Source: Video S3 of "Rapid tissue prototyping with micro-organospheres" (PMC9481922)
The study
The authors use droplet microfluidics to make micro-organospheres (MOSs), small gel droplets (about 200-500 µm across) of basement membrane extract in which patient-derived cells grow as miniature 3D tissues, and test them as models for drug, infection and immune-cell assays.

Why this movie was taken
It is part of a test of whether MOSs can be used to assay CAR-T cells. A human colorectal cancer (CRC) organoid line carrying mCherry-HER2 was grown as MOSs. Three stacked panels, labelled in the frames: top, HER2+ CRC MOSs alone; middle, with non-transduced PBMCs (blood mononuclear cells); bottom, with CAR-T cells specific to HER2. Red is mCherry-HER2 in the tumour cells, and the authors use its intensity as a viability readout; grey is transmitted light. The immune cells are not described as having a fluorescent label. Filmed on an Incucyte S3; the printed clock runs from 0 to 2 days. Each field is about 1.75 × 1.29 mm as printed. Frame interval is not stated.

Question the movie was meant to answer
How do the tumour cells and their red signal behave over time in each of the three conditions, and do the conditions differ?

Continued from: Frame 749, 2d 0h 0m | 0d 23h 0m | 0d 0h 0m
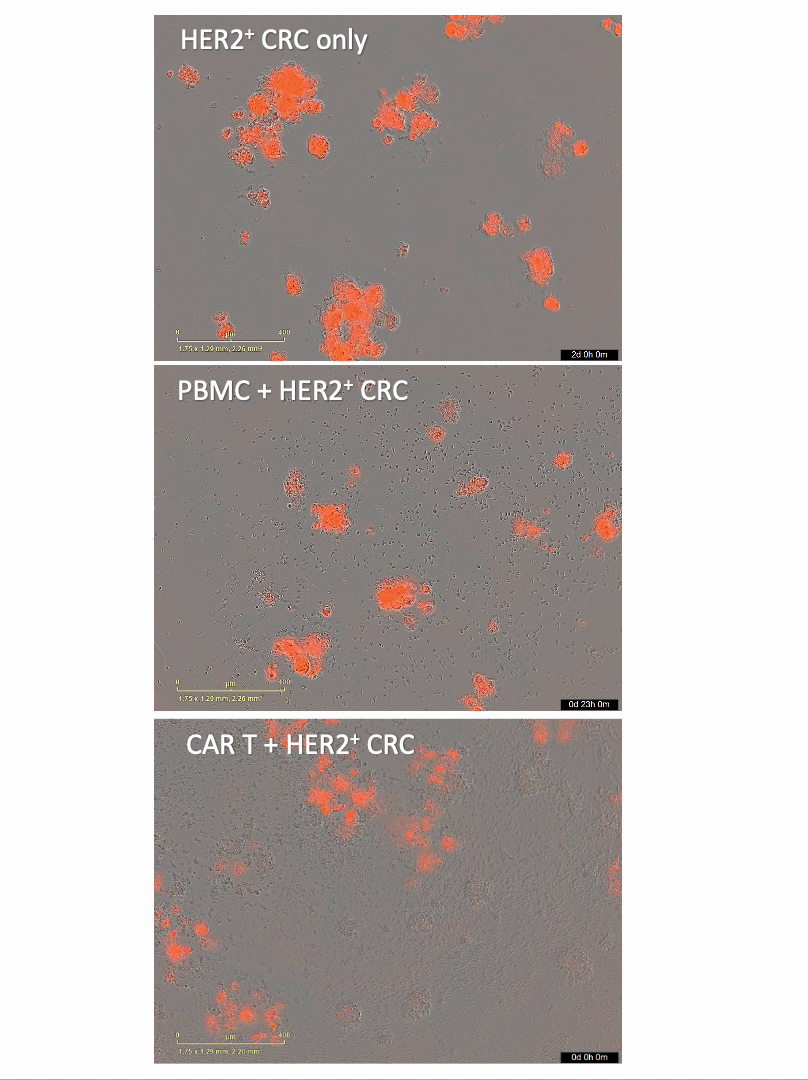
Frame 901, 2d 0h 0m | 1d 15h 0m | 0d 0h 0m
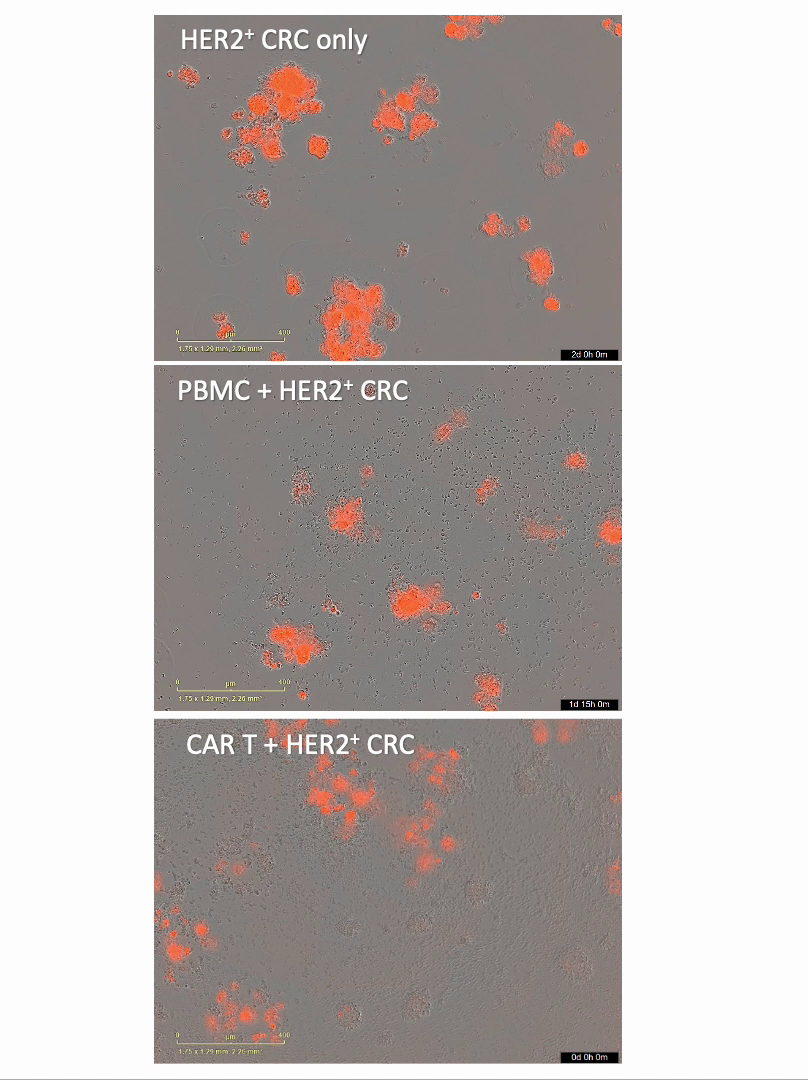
The tumour cells beside PBMCs are still largely viable at 39 hours, but their mCherry-HER2 has stopped rising and they now lose small pieces while the large bodies keep consolidating. Within about six hours the lower-left group folds its branches into a compact, two-lobed mass, and the central oval merges with nearby satellites into a longer body. Adhesion and contraction probably drive both. Total reporter stays close to its 23-hour level, whereas the tumour alone gained roughly a fifth over a similar stretch, so growth here is probably offset by patchy loss. One small mCherry-HER2-positive satellite gradually moves away from the central body, and after about 34 hours another fragment appears below the lower-left group and drifts off, probably as weakly attached pieces.

Two small clusters to the left become grainy and nearly mCherry-negative, probably dying, while a cluster near the right edge spreads into a faint blur, where defocus could contribute. Grains also thicken around the main bodies, to about twice the density found well away, up from about 1.4 times at the start. The tumour alone showed no such build-up, so PBMCs are probably gathering, although shed tumour cells cannot be told apart without an immune label. Many PBMCs remain scattered, and weak alloreactivity is possible but not shown. The CAR-T well remains at 0 h.

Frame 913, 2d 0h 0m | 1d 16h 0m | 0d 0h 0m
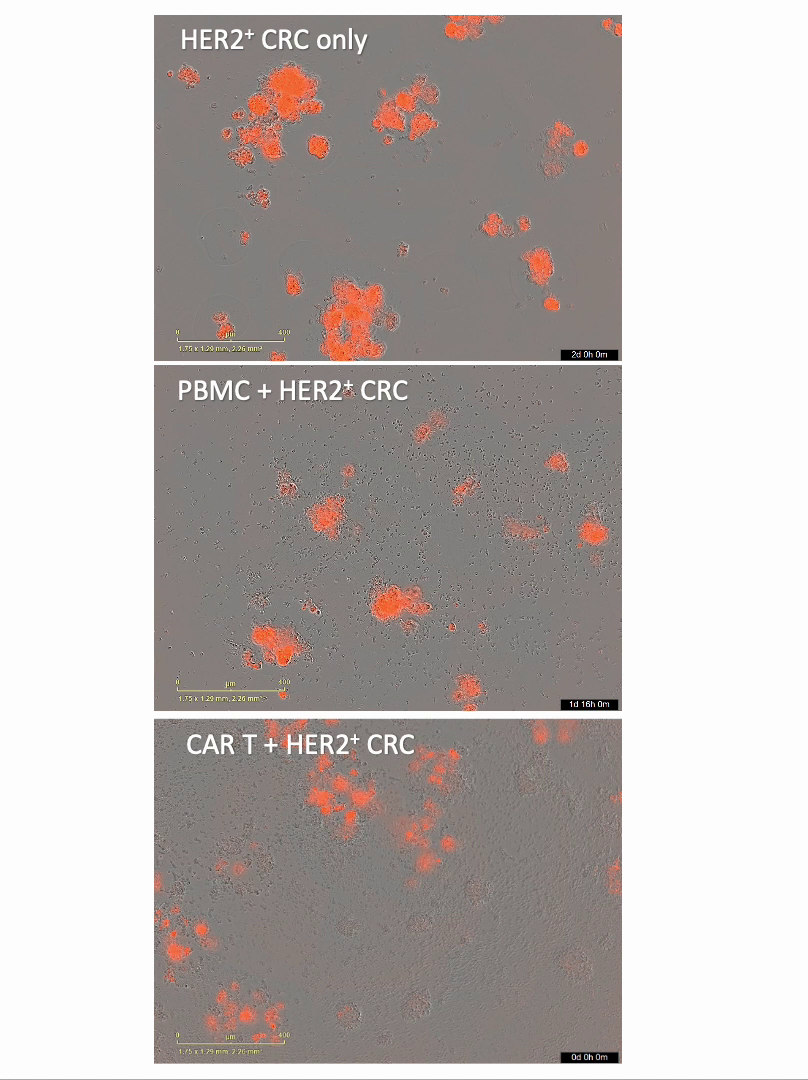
The tumour cells beside PBMCs mostly keep their arrangement and their mCherry-HER2 through this hour, so there is no sudden killing at 40 hours. Nearly all clusters shift together by about 70 µm, which again fits movement of the field or plate rather than migration.

One small mCherry-positive satellite beside the central body behaves differently: after allowing for the shared shift, it ends up about 100 µm away from its earlier place, level with a second satellite that held its position. That is fast for a carcinoma cluster crawling through matrix, so it was probably loose and carried by fluid when the plate moved. This supports the idea that the tumour releases weakly attached pieces.

The central body shows clearer rounded lobes on one side, so its merger is incomplete, though better focus may simply reveal them. The grainy, mCherry-poor clusters stay dim, and PBMCs remain mostly scattered. The CAR-T well is still at 0 h.

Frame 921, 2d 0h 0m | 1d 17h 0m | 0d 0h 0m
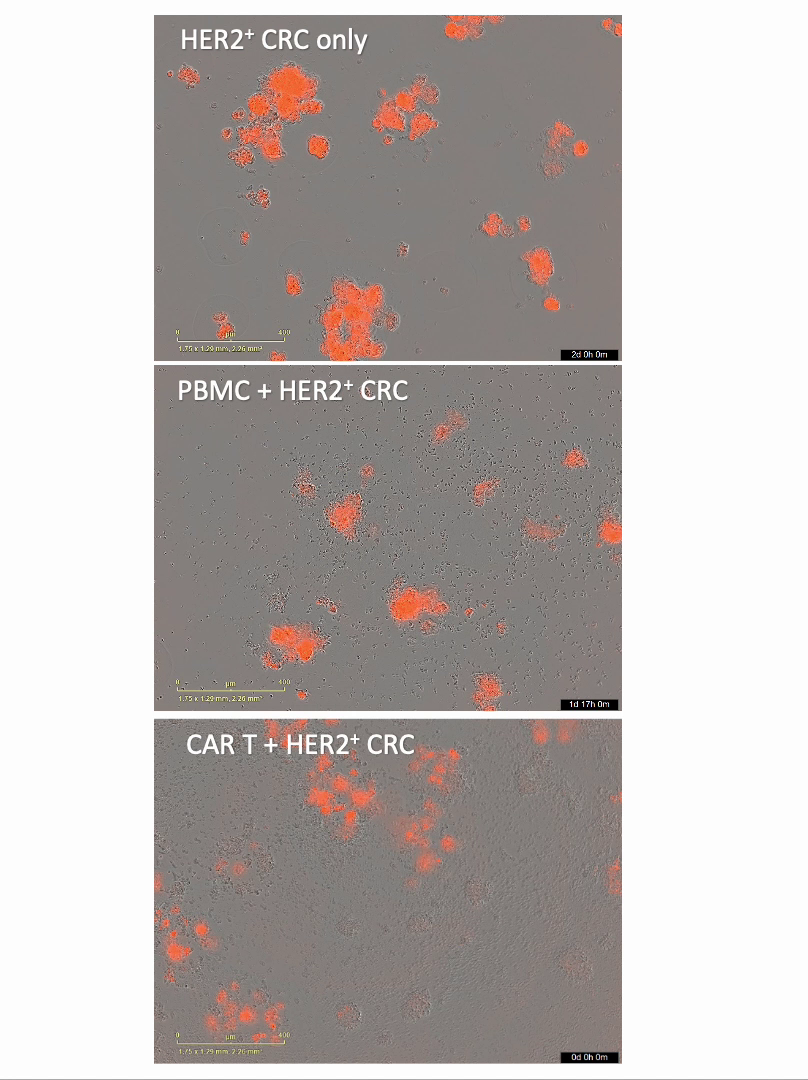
The tumour cells beside PBMCs remain largely viable through this hour. The central body, the two-lobed lower-left group and the upper-left cluster keep their mCherry-HER2 and arrangement, with no abrupt killing at 41 hours. Almost all clusters shift together by about 70 µm, back over the path of the previous hour, which again fits movement of the field or plate. The right-edge cluster is partly carried out of view, so its apparent shrinkage is not cell loss.

The small satellite beside the central body again moves independently, by about 50 µm after allowing for the shared shift, while its neighbour holds position. It moves back about halfway toward where it lay two hours ago, instead of travelling farther out. Such to-and-fro movement fits a piece that is loose in fluid, not one crawling away or anchored in gel. The fragment below the lower-left group travels with the other clusters, so it is not drifting further at present.

The central body's rounded lobes look less distinct, probably from tilt or focus. Grainy clusters stay dim and many PBMCs scattered. The CAR-T well remains at 0 h.

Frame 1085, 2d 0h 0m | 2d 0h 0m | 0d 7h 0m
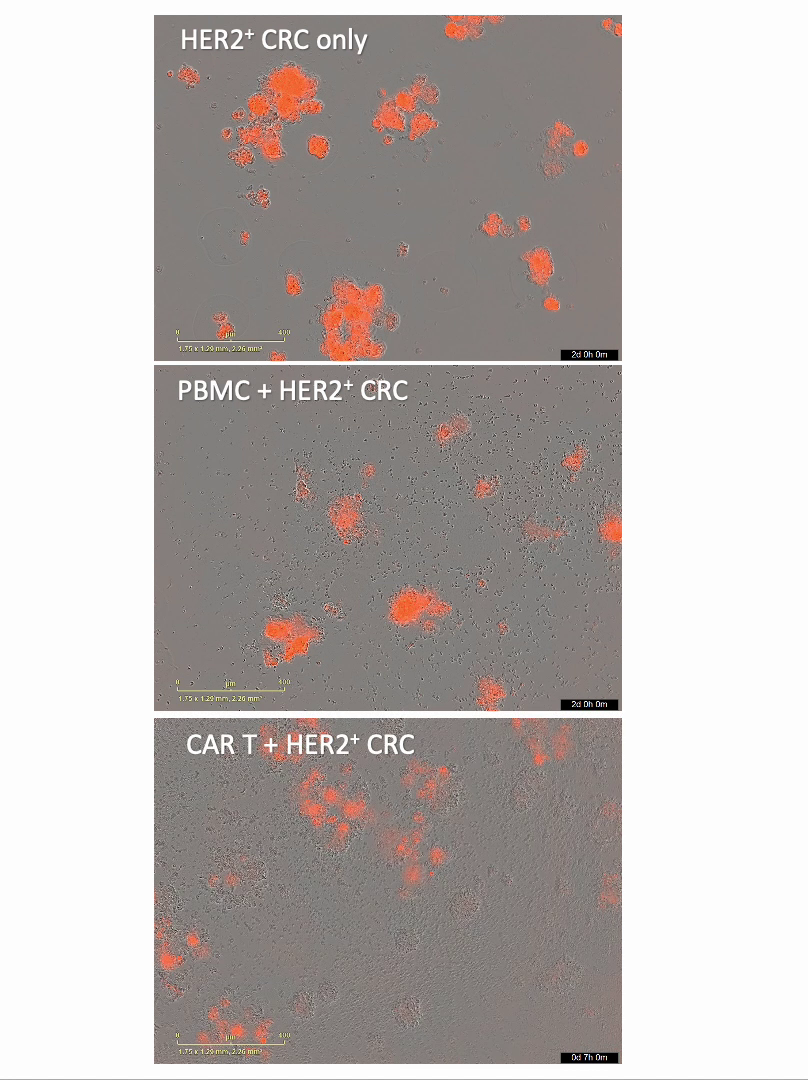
The tumour cells beside CAR-T cells lose about a third of their mCherry-HER2 in the first 7 hours. The fall begins within the first hour or two and affects every large group, leaving each with roughly two thirds to three quarters of its starting signal. At 7 hours both controls were slightly brighter than at their start, so ordinary imaging wear is unlikely. Early killing is the likely cause, although most lobes persist and loss of HER2 from living cells would look similar.

The immune cells also rearrange. Around the dim cluster at left, grains that first formed a ring some 250 µm across with an open middle now occupy the middle too. They are probably T cells spreading over or into a gel droplet toward the small tumour bodies inside, though depth is not resolved. Most tumour and the largest right-hand aggregate share a shift of about 60 µm, which is not homing. Other aggregates move separately: one travels about 190 µm relative to the tumour in four hours and then jumps roughly 100 µm in the next, so it is loose and probably carried by fluid.

The tumour cells beside PBMCs finish 48 hours largely mCherry-positive. The lower-left group opens into a branched body between about 46 and 48 hours, so the compact two-lobed mass I described was not a settled fusion. The grainy cluster at left keeps almost no reporter. Grains stay denser around the main bodies, but this control shows no widespread killing.

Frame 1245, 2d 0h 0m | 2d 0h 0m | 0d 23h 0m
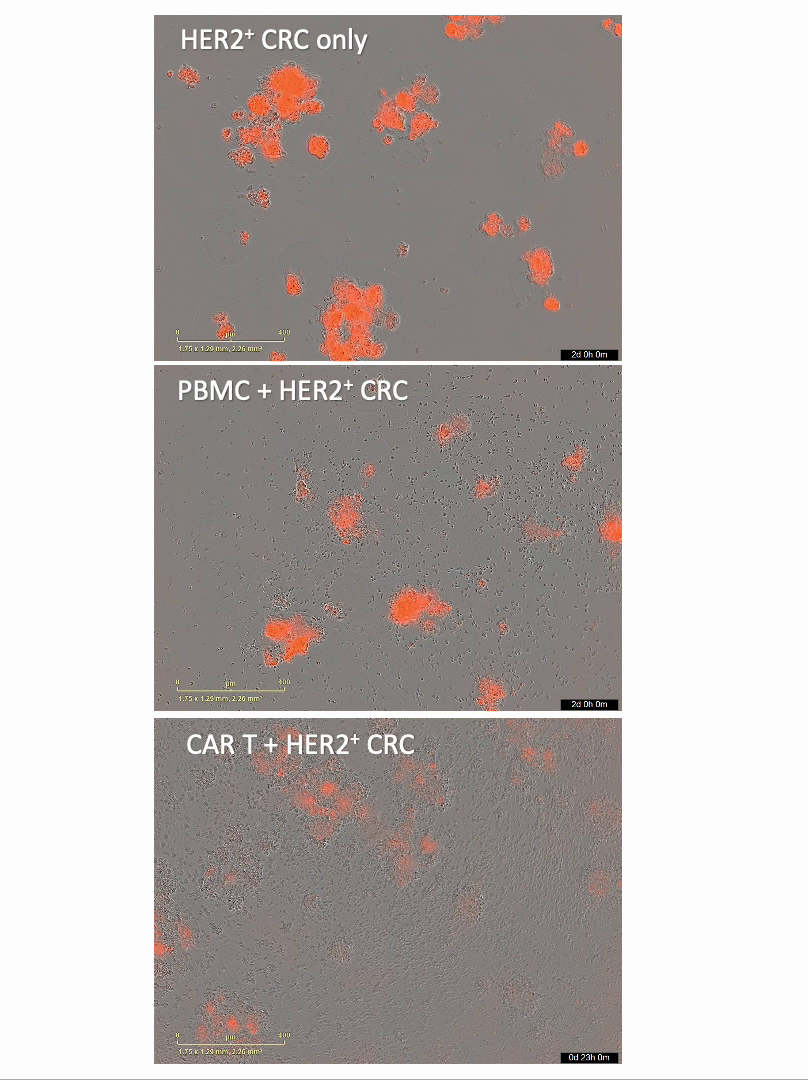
The CAR-T cells are now probably killing tumour: between 7 and 23 hours mCherry-HER2 declines gradually in nearly every cluster, with no single collapse. About half the starting signal remains at 13 hours and a little over a quarter at 23. In the upper groups, distinct bright lobes shrink to a few foci in a weak haze, while grainy cells or debris broaden around them. The dim cluster at left is filled with grains by 13 hours and looks looser at 23, with only traces of reporter, though softer focus may contribute to that. In other solid-tumour cells, T cells often need several sublethal hits that add up to death [PMC8410835], which would fit this slow erosion from many sites. HER2 internalisation, or removal by T cells as described for other CAR targets [PMC9953964], could also lower the signal.

One contact is visible. Between 14 and 15 hours a rounded, mCherry-poor aggregate about 100 µm wide leaves its place and a similar grainy mass appears against the tip of the tumour group about 180 µm away, where it stays. Probably it is a T-cell clump that docked, carried there or crawling. Other aggregates wander to and fro, and at least two slip out of the field, so their disappearance does not show that they break up.

At the same 23 hours, tumour cells alone and beside PBMCs had brighter reporter than at their start, which favours a CAR-T effect despite the unequal starting densities. Some tumour cells still retain reporter, so clearance is incomplete.

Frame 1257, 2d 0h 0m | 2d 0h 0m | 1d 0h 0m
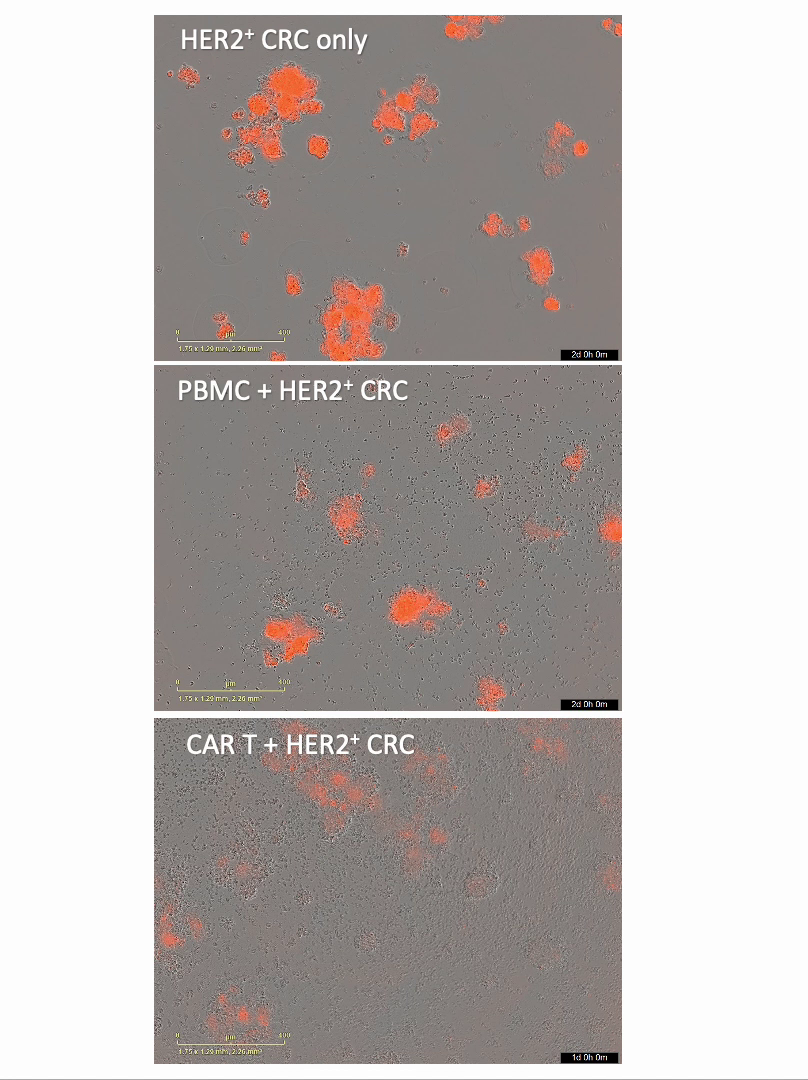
The tumour cells under CAR-T attack lose almost no mCherry-HER2 in this hour, so the decline stays slow and patchy. The main upper group keeps several bright foci in its haze, and the neighbouring group to its lower right perhaps dims slightly, within what focus could cause. The left-edge cluster looks fuller only because a shared shift of about 50 µm brings more of it into view. The largest right-hand aggregate moves with the tumour, so this is not homing, while smaller and more distant aggregates change place by their own amounts and are still loose.

The dim cluster at left now appears as a tighter granular mass with a few reporter foci, and the right-hand aggregate regains a clear outline. This weakens my reading that the first was loosening into grains; tilt or focus probably contributed, though T cells may also be packing around remaining tumour. At 24 hours some tumour cells still hold reporter, a little over a quarter of the starting signal, whereas both controls had gained signal by this age.

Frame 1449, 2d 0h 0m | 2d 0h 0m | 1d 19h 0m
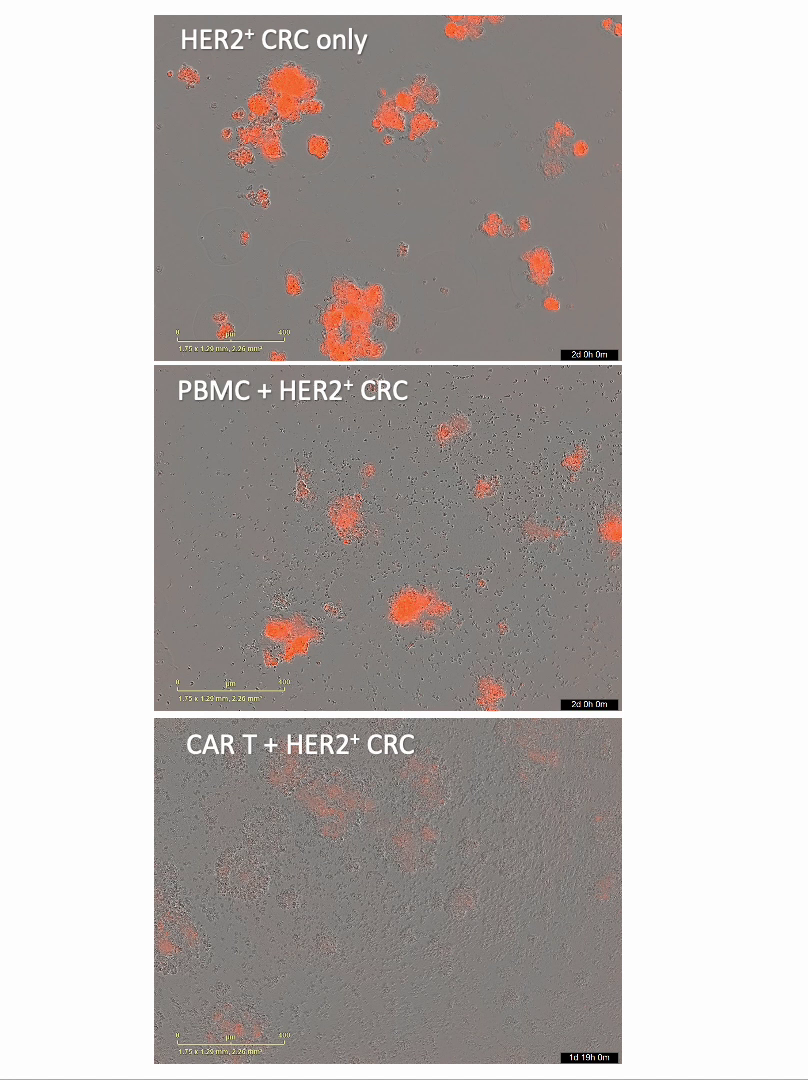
The CAR-T cells are probably still killing the tumour. Between 24 and 43 hours the remaining mCherry-HER2 fades step by step, from a little over a quarter of its starting level to about a twentieth. The main upper group and its lower-right neighbour are now mostly weak, grainy haze, and the left-hand cluster has almost no reporter. Its grains stay crisp, so defocus alone does not explain the loss. The gradual fading fits repeated attacks on individual cells, and loss of surface HER2 could add to it.

The clusters dim without disappearing: granular mounds still occupy their sites, and the left-edge cluster keeps a few reporter patches among packed grains. At left, the former ring of grains is a packed disc about the size of a small gel droplet. These mounds are probably T cells mixed with dying tumour and debris held by gel, so the haze may include both survivors and residual protein. The rounded aggregate to the right has kept its place among the tumour clusters and carries a faint, steady trace of reporter, so my reading of it as a pure T-cell clump was probably too simple. It may be a small tumour body covered by T cells.

At similar ages both controls kept bright bodies, strengthening the case for a CAR-T effect, though unequal cell densities remain a caveat.

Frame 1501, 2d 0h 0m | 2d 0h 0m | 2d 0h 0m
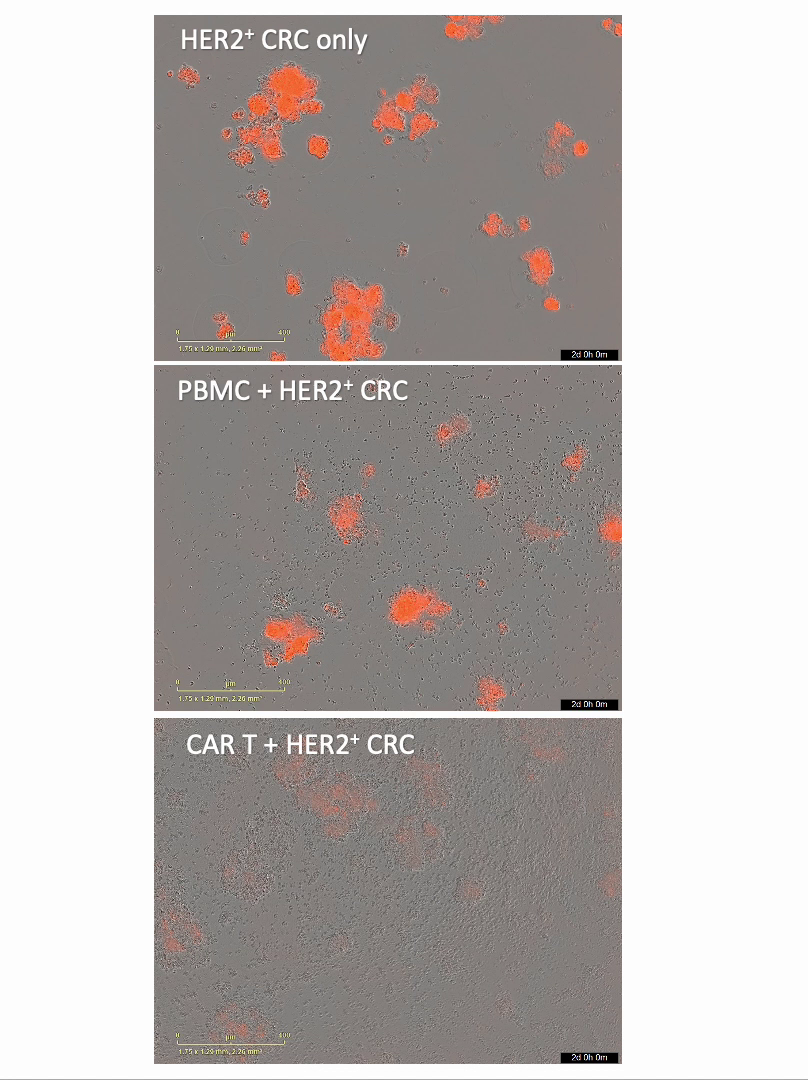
The tumour cells exposed to CAR-T cells end at 48 hours with only weak mCherry-HER2, about a twentieth of the starting signal, and over these last five hours the loss has nearly levelled off. The main upper group keeps its granular haze, and its lower-right neighbour evens out slightly, within what focus could cause. Few bright cells probably remain to be lost. The residue may be dead-cell protein trapped in gel, or survivors with low HER2, which this reporter cannot separate. The left-hand mound still holds its packed grains and a faint trace of reporter, so it was not completely cleared.

All three wells can now be compared at 48 hours, each with its own start. Tumour alone nearly doubled its total reporter; tumour beside PBMCs gained about a quarter, nearly all within the first day, then plateaued with patchy losses; nearly every cluster with CAR-T cells is dim. Because signal rose under the same kind of repeated imaging, bleaching is an unlikely cause of the CAR-T loss. This favours CAR-T killing, but the denser immune cells, and the probable activation of T cells during expansion, mean HER2 specificity is not isolated here.

